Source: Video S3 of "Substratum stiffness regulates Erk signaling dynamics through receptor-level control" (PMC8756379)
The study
The authors grow MCF10A human mammary epithelial cells on fibronectin-coated polyacrylamide gels of different stiffness, and use live imaging and optogenetics to study Erk signalling.

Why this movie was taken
To drive the pathway from inside the cell, at Ras, without growth factor. Cells carry OptoSOS, in which blue light recruits the catalytic part of SOS, a Ras activator, to the membrane. They were kept in growth factor-free medium; stimulation was 120 min of 450 nm light (500 ms pulses every minute), then light off. The frames do not mark when light is on. Grey should be the Erk reporter KTR-iRFP, which leaves the nucleus when Erk activity is high and is nuclear when it is low. Left: soft gel, 0.1 kPa; right: stiff gel, 4 kPa. Clock 00:00 to 02:40, read as h:min. Scale bar 50 µm.

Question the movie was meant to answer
How does Erk activity behave over time under Ras-level light stimulation on each gel?

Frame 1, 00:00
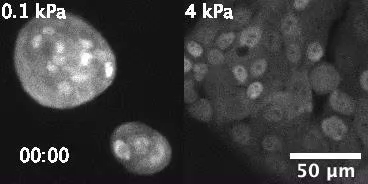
These MCF10A mammary epithelial cells carry a light switch for Ras. Blue light brings the catalytic part of SOS to the plasma membrane, where it loads Ras with GTP; Ras then drives Raf, MEK and Erk without growth factor or receptor. Active Erk phosphorylates KTR-iRFP, favouring its export from the nucleus, and phosphatases reverse this when Erk activity falls, so the reporter can track activity both up and down within minutes. The experiment asks whether stiffness still shapes Erk activity over time when the pathway is driven at Ras, downstream of EGFR.

The substrate has already set two architectures. On 0.1 kPa the cells hold together in compact, smooth-edged clusters, probably because the gel offers too little resistance for adhesions to build traction. On 4 kPa they have spread into a broad, flat sheet with a few gaps and one large rounded cell, possibly in mitosis.

Erk activity looks low in many cells, as expected without growth factor: on the stiff gel many nuclei hold more reporter than their cytoplasm, though others are only slightly brighter, so the baseline varies. In the soft clusters the bright patches are probably nuclei holding reporter, but cell overlap makes single-cell readings less certain.

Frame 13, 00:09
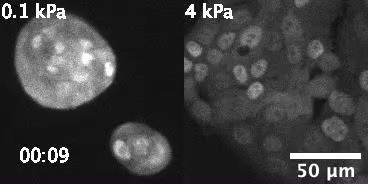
The large rounded cell in the stiff-gel sheet was indeed in mitosis: it is spherical until about 00:04, lengthens at 00:05, is pinched by 00:06, and by 00:07 to 00:09 is two daughters lying within the plane of the sheet. The speed fits an actomyosin ring constricting after chromosome separation, with a cleft opening most clearly on one side. The division is no sign of a Ras response, because this cell had already rounded when the movie began.

Its reporter is even throughout, probably because the nuclear envelope had broken down and let KTR mix with the cytoplasm. The daughters show no clear bright nuclei yet, so neither can be read as high Erk.

The sheet is also closing its gaps on its own. The long fissure above the dividing cell keeps only about a third of its open area by 00:09, and the gap below it has begun to shrink, so these cells are moving before any stimulus is marked.

Erk activity shows no coordinated rise. Bright interphase nuclei on 4 kPa keep their reporter, and the soft clusters keep their bright patches, apart from a slow dimming of one low in the larger cluster. Probably the light is still off.

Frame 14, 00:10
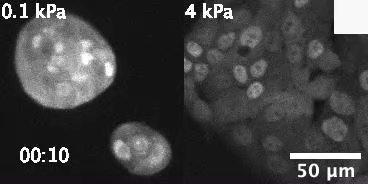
Ras stimulation probably begins here. A square marker overlaid on the stiff-gel panel appears at 00:10, most likely a light-on sign. That timing fits the protocol: ten minutes of baseline, 120 minutes of light and 30 minutes of recovery would fill the 02:40 clock. It also supports the earlier reading that the light was off until now.

Erk has not visibly responded yet. The bright nuclei on 4 kPa still hold KTR above their cytoplasm, and the soft clusters keep their bright patches; the slight loss of nuclear texture is within image noise. This lag is expected: in comparable optogenetic systems SOS reaches the membrane within seconds to a minute, but Ras loading, the Raf-MEK-Erk relay and then reporter export together take several minutes. These frames therefore serve as each cell's own baseline. If the light is on, nuclei that are bright now should dim relative to their cytoplasm.

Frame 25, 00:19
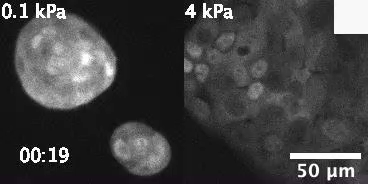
Ras stimulation now drives Erk activity up on both gels, confirming that the marker means light on. On 4 kPa, KTR starts leaving the fastest nuclei about 2 to 3 minutes after it appears and others over the next few minutes, while the brightest nucleus in the crowded group waits until about 00:18. By 00:19 several once-bright nuclei match their cytoplasm, and some cells show nuclei clearly darker than it. Bleaching would not spare neighbouring nuclei or reverse this contrast. The response is uneven: a few nuclei in the crowded group stay bright, perhaps because those cells carry less OptoSOS. In fibroblasts, Erk amplitude followed OptoSOS level (PMC9189677).

The soft clusters respond too, starting at about 00:13 to 00:14, and their bright patches fade toward the surrounding cytoplasm by 00:17 to 00:19. Low stiffness therefore does not block signalling from Ras to Erk, and no delay is evident, though overlap limits the comparison.

The gaps in the stiff-gel sheet finish closing by about 00:20. They were already shrinking before the marker, and the two new daughters flatten and spread across them as they leave mitosis, so Ras need not be the cause, although the lower gap does close faster after 00:12. The soft clusters keep their outlines.

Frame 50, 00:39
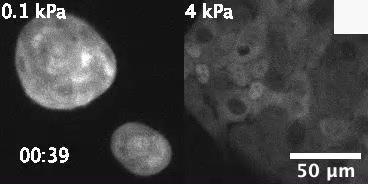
Ras stimulation is now holding Erk activity up and bringing in slower cells. On 4 kPa, a nucleus near the sheet's free edge has lost its excess KTR by about 00:25, and one in the crowded group fades into its cytoplasm by 00:28 to 00:30. Another cell's nucleus, already darker than its cytoplasm at 00:19, empties further from about 00:36 and is a sharp dark disc by 00:39, with about half the cytoplasmic signal, so export far outpaces import there. At least three bright nuclei in the crowded group persist, and they differ: two have lost much of their excess KTR, while one near the left edge is essentially unchanged from baseline. Slow timing alone no longer explains that cell; low OptoSOS or strong phosphatase activity could.

In the smaller soft cluster the bright patches blend away by about 00:25 to 00:28, and a darker, nucleus-sized area stays low in the larger one, where a bright nucleus lay at the start. Its brightest patches hardly change, so they may be overlapping cells or high reporter expression rather than low Erk.

No responding nucleus clearly refills on either gel. Repeated pulses probably keep renewing membrane SOS and Ras-GTP, outweighing feedback on Raf and MEK.

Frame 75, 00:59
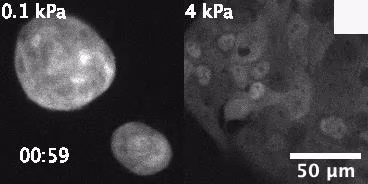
Erk activity is now falling in many stiff-gel cells while the stimulation marker stays on. On 4 kPa, KTR starts re-entering nuclei by about 00:45 to 00:49. By 00:52 to 00:59 several nuclei in the crowded group, and one in the sheet to its right, again stand out above their cytoplasm, while darkened nuclei elsewhere fade into it. If light is still arriving, the pathway is adapting, so my earlier view that renewed Ras-GTP outweighs feedback no longer holds here. Erk's inhibition of Raf and MEK, plus induced phosphatases such as DUSPs, could explain this; loss of OptoSOS recruitment is also possible.

The cell with the clearest dark nucleus turns uniform by 00:52 and becomes compact, opening a gap beside it. It may be contracting or entering mitosis, so its even KTR is not a clean Erk reading.

In the larger soft cluster the dark nucleus-sized area persists, suggesting Erk stays high there, though overlap limits the comparison.

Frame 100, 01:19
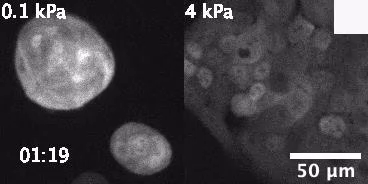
Erk activity has settled into a mixed, partly adapted state on 4 kPa while the stimulation marker stays on. Several nuclei in the crowded group, and the one in the sheet to its right, still hold KTR above their cytoplasm, and a once-dark nucleus at the upper left of the sheet has now refilled past its cytoplasm, so the earlier fall was not brief. One recovered nucleus at the top of the group fades by about 01:16, suggesting Erk rose again there, although a focus shift could contribute. Differences in OptoSOS level and feedback strength probably set each cell's balance.

The compact cell rounds further by 01:12 and lengthens at 01:19 without a clear cleft; contraction or mitotic entry both remain possible. Near the sheet's upper edge, a second cell follows the same course: its dark nucleus fills to match its cytoplasm between about 01:05 and 01:11, and the cell then rounds behind the marker. This is probably another mitotic entry, with envelope breakdown letting KTR mix. The gap opens along its border, and its neighbour is left angular as it pulls in.

The soft clusters show no widespread nuclear refilling, and the larger one keeps its low dark nucleus, consistent with prolonged Erk activity. A central patch in that cluster has begun to brighten slightly, so not every region holds steady.

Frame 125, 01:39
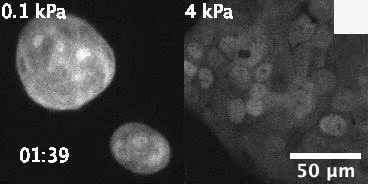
The compact cell in the stiff-gel sheet was in mitosis, which settles the earlier choice between contraction and mitotic entry. It is elongated at 01:19, pinched in two by 01:22, and two separate daughters by 01:23 to 01:25. A cortical actomyosin ring probably drove this fast cleavage, as in the first division. The cell was already compact about 30 minutes earlier, so its even KTR probably reflected rounding and envelope breakdown rather than Erk. The left daughter broadens and dims as it respreads, while the right one stays compact and bright; the gap beneath them closes by about 01:32. The other rounding cell, at the sheet's upper edge, is now a smooth sphere set off by a gap, as expected in mitosis.

Elsewhere on 4 kPa Erk holds its mixed, partly adapted state under the stimulation marker. Several nuclei in the crowded group keep their KTR, and the one at the top that had faded stands out again by about 01:32, so its Erk rise was brief.

The soft clusters adapt a little too. In the smaller one, nuclear patches lost after light began reappear faintly, and a central patch in the larger one continues to strengthen. The low nucleus in the larger cluster stays slightly below its surroundings, so its Erk probably remains high.

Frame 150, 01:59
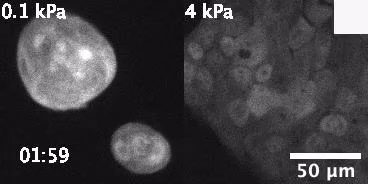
Erk activity on 4 kPa keeps drifting in individual cells while stimulation continues, with no sheet-wide change. Some nuclei hold KTR throughout, including the one in the sheet to the right of the crowded group. Near the left edge, two nuclei fade by about 01:56, suggesting Erk rose there, while a bright neighbour stays distinct. Such divergence under a shared light schedule probably reflects cell-to-cell differences in OptoSOS level and feedback.

The daughters of the second division return to interphase. The left one rebuilds a nucleus that is darker than its cytoplasm from about 01:48 to 01:52, so its new envelope is exporting KTR and Erk is probably active there. The right one, compact until about 01:48, spreads into an angular cell by 01:56, still with even KTR. At the sheet's upper edge the rounded cell shrinks to a smaller profile by 01:56 and begins to spread by 01:59. It has probably divided, but its other half would lie behind the marker.

In the larger soft cluster the low dark nucleus fills until it matches its surroundings by about 01:59, and a region at its right edge brightens too. Erk is therefore probably easing in parts of this cluster with the light still on. A small bulge forms at its lower edge, probably local rearrangement.

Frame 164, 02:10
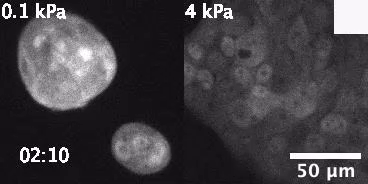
Erk activity on 4 kPa remains uneven under continued stimulation. Near the left edge, one nucleus regains some KTR from about 02:06, so the rise in Erk inferred there is easing after some 15 to 20 minutes, while the other faded nucleus stays faint. The nucleus in the sheet to the right holds its contrast.

The left daughter of the second division keeps a nucleus darker than its cytoplasm, still consistent with active Erk. The right daughter flattens further, and a bright lens-shaped nucleus stands out at its upper border from about 02:03. This is the long-bright nucleus of the neighbouring cell, now less hidden by the thick daughter, rather than a new fall in Erk.

The gap near the sheet's upper edge closes by about 02:08 to 02:10 as the cell that had rounded there flattens and meets its neighbours again, which fits recovery from mitosis.

In the soft clusters KTR continues to return slowly. The low nucleus in the larger cluster is now slightly brighter than its surroundings, and the reappeared patches persist in the smaller one, though all remain well short of their starting brightness or only near it. The marker is still on at 02:10, about when the light should stop, so these frames serve as the pre-recovery reference.

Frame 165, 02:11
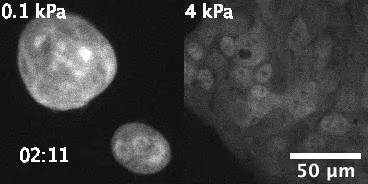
Ras drive from the light probably stops here: the stimulation marker, on since 00:10, is gone at 02:11, matching the 120-minute protocol. The partial Erk decline seen on 4 kPa from about 00:45, and later in parts of the soft clusters, therefore happened within the scheduled light period, which supports adaptation, though weaker OptoSOS recruitment remains possible.

Erk has not visibly responded within this one-minute step. On 4 kPa the same nuclei hold KTR above their cytoplasm, and their slightly crisper outlines are no larger than frame-to-frame image variation. The soft clusters keep their shapes and their bright and dark areas.

A short lag is expected. The light-sensitive pair used in OptoSOS separates with a half-life of about 30 seconds in the dark (PMC9189677); GAPs then switch Ras off, phosphatases inactivate MEK and Erk, and KTR must be dephosphorylated and re-imported. If light was still sustaining Erk, KTR should refill nuclei over the next several minutes on both gels, most clearly in cells that had adapted least, such as the left daughter with its dark nucleus.

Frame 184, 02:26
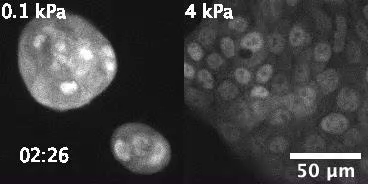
Erk activity collapses on both gels once Ras drive ends, the refilling expected after light-off. On 4 kPa, KTR begins re-entering many nuclei by about 02:13 to 02:16, and by 02:19 to 02:21 most stand out as discs, many with dark spots that are probably nucleoli. Contrast is still growing at 02:26, when tracked nuclei average about 1.8 times their surroundings, close to their level before light. In the larger soft cluster the low-lying nucleus, already slightly bright, climbs steeply from 02:13 and is brilliant by 02:19 to 02:21; another brightens at the right edge, and the smaller cluster regains two bright patches. With GAPs and phosphatases now unopposed, much of the reset takes about ten minutes on either gel.

This refilling shows that light was still sustaining Erk in many cells on both gels, so adaptation was only partial and complete loss of OptoSOS recruitment is unlikely. Most nuclei that had stayed bright gain contrast, and the left daughter's dark nucleus now fills past its cytoplasm, confirming that its Erk had been high. The larger soft cluster's most constant bright patches change little, fitting overlap or low Erk throughout.

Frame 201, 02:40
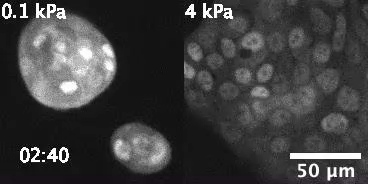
Erk activity stays low on both gels through the end of recovery, and the reset completes. On 4 kPa the refilled nuclei keep their KTR from 02:26 to 02:40 and gain a little more, their average contrast rising from about 1.8 to 1.9, and none clearly empties again. A few blurred nuclei in the lower crowded group, where the second division took place, become slightly more distinct, from late import or flattening. In the larger soft cluster the low-lying nucleus stays bright, and the upper of two patches at its right edge keeps brightening and separates clearly by 02:35 to 02:40; the smaller cluster holds its two bright patches.

MCF10A cells given EGF often fire sporadic Erk pulses; none is evident here, probably because without growth factor or light little Ras-GTP forms, although 14 minutes is a short window.

Overall, driving Ras raised Erk reversibly on both gels, so softness does not block the pathway below Ras. Partial adaptation appeared on both: some 4 kPa nuclei regained KTR from about 00:45, and parts of the soft clusters refilled more gradually over the second hour. Neither returned fully to baseline under light, and cell overlap keeps any difference between the gels provisional.

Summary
OptoSOS lets light switch on Ras directly, so Raf, MEK and Erk run without growth factor. Active Erk drives KTR-iRFP out of the nucleus, and phosphatases bring it back. MCF10A cells formed compact clusters on 0.1 kPa and a spread sheet on 4 kPa, both with mostly low Erk at 00:00. A marker, probably showing light on, appeared at 00:10. KTR began leaving the fastest nuclei on both gels 2 to 4 minutes later, and by 00:19 Erk had risen on both, with slower cells following until about 00:36. From about 00:45, KTR partly returned to some 4 kPa nuclei, and over the second hour to parts of the soft clusters, probably through negative feedback, while many cells stayed active. Two cells divided on 4 kPa, cleaving by 00:07 and 01:22 to 01:23; a third rounded from about 01:10 and probably divided behind the marker. The marker was gone at 02:11. KTR had largely refilled nuclei on both gels by 02:26 and stayed there to 02:40. Erk therefore followed Ras drive reversibly, with partial adaptation on both gels.

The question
Ras-level light raises Erk within about ten minutes on both gels, holds it above baseline in many cells for two hours, and lets much of it fall within about ten minutes of darkness. Low stiffness therefore does not block the pathway below Ras. Frames 00:00 and 00:19 show the rise, 01:19 and 02:10 the maintained response, and 02:40 the reset. In 13 tracked 4 kPa nuclei, mean KTR relative to the surroundings fell from about 1.85 to 1.2, was 1.35 late in the light, and returned to 1.9, so about a quarter of the loss recovered under light. Six tracked soft-cluster regions also regained part of theirs. The movie answers the question partly. Overlapping cells, one field per gel and no dark control mean that a stiffness difference in strength or adaptation is neither shown nor excluded.

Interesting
1. Two 4 kPa cells with very dark nuclei filled them within about six minutes and then rounded; one was later seen to divide. Its nucleus had emptied further from about 00:36, before filling at 00:45 to 00:51. Mitotic kinases such as Cdk1 may phosphorylate the KTR late in G2, adding to Erk's effect. My confidence is low with two cells. Repeat with MEK and Cdk1 inhibitors and a non-phosphorylatable KTR.

2. The most resistant nuclei lay mainly in the crowded group on 4 kPa, and one near its left edge barely changed by 00:40. Crowding could limit Erk below Ras, although low OptoSOS in those cells is equally plausible. My confidence is low to moderate. Measure OptoSOS, local density and KTR in each cell, then vary plating density.

3. After light-off, the low-lying nucleus and a right-edge nucleus in the larger soft cluster became brighter than at 00:00, whereas the average 4 kPa nucleus simply returned to its starting level. Lingering DUSPs could push Erk below its starting level in some cells. My confidence is low, since focus or cell position may have shifted. Track nuclear-to-cytoplasmic KTR in three dimensions for several hours, measure phospho-Erk, and block DUSP induction.

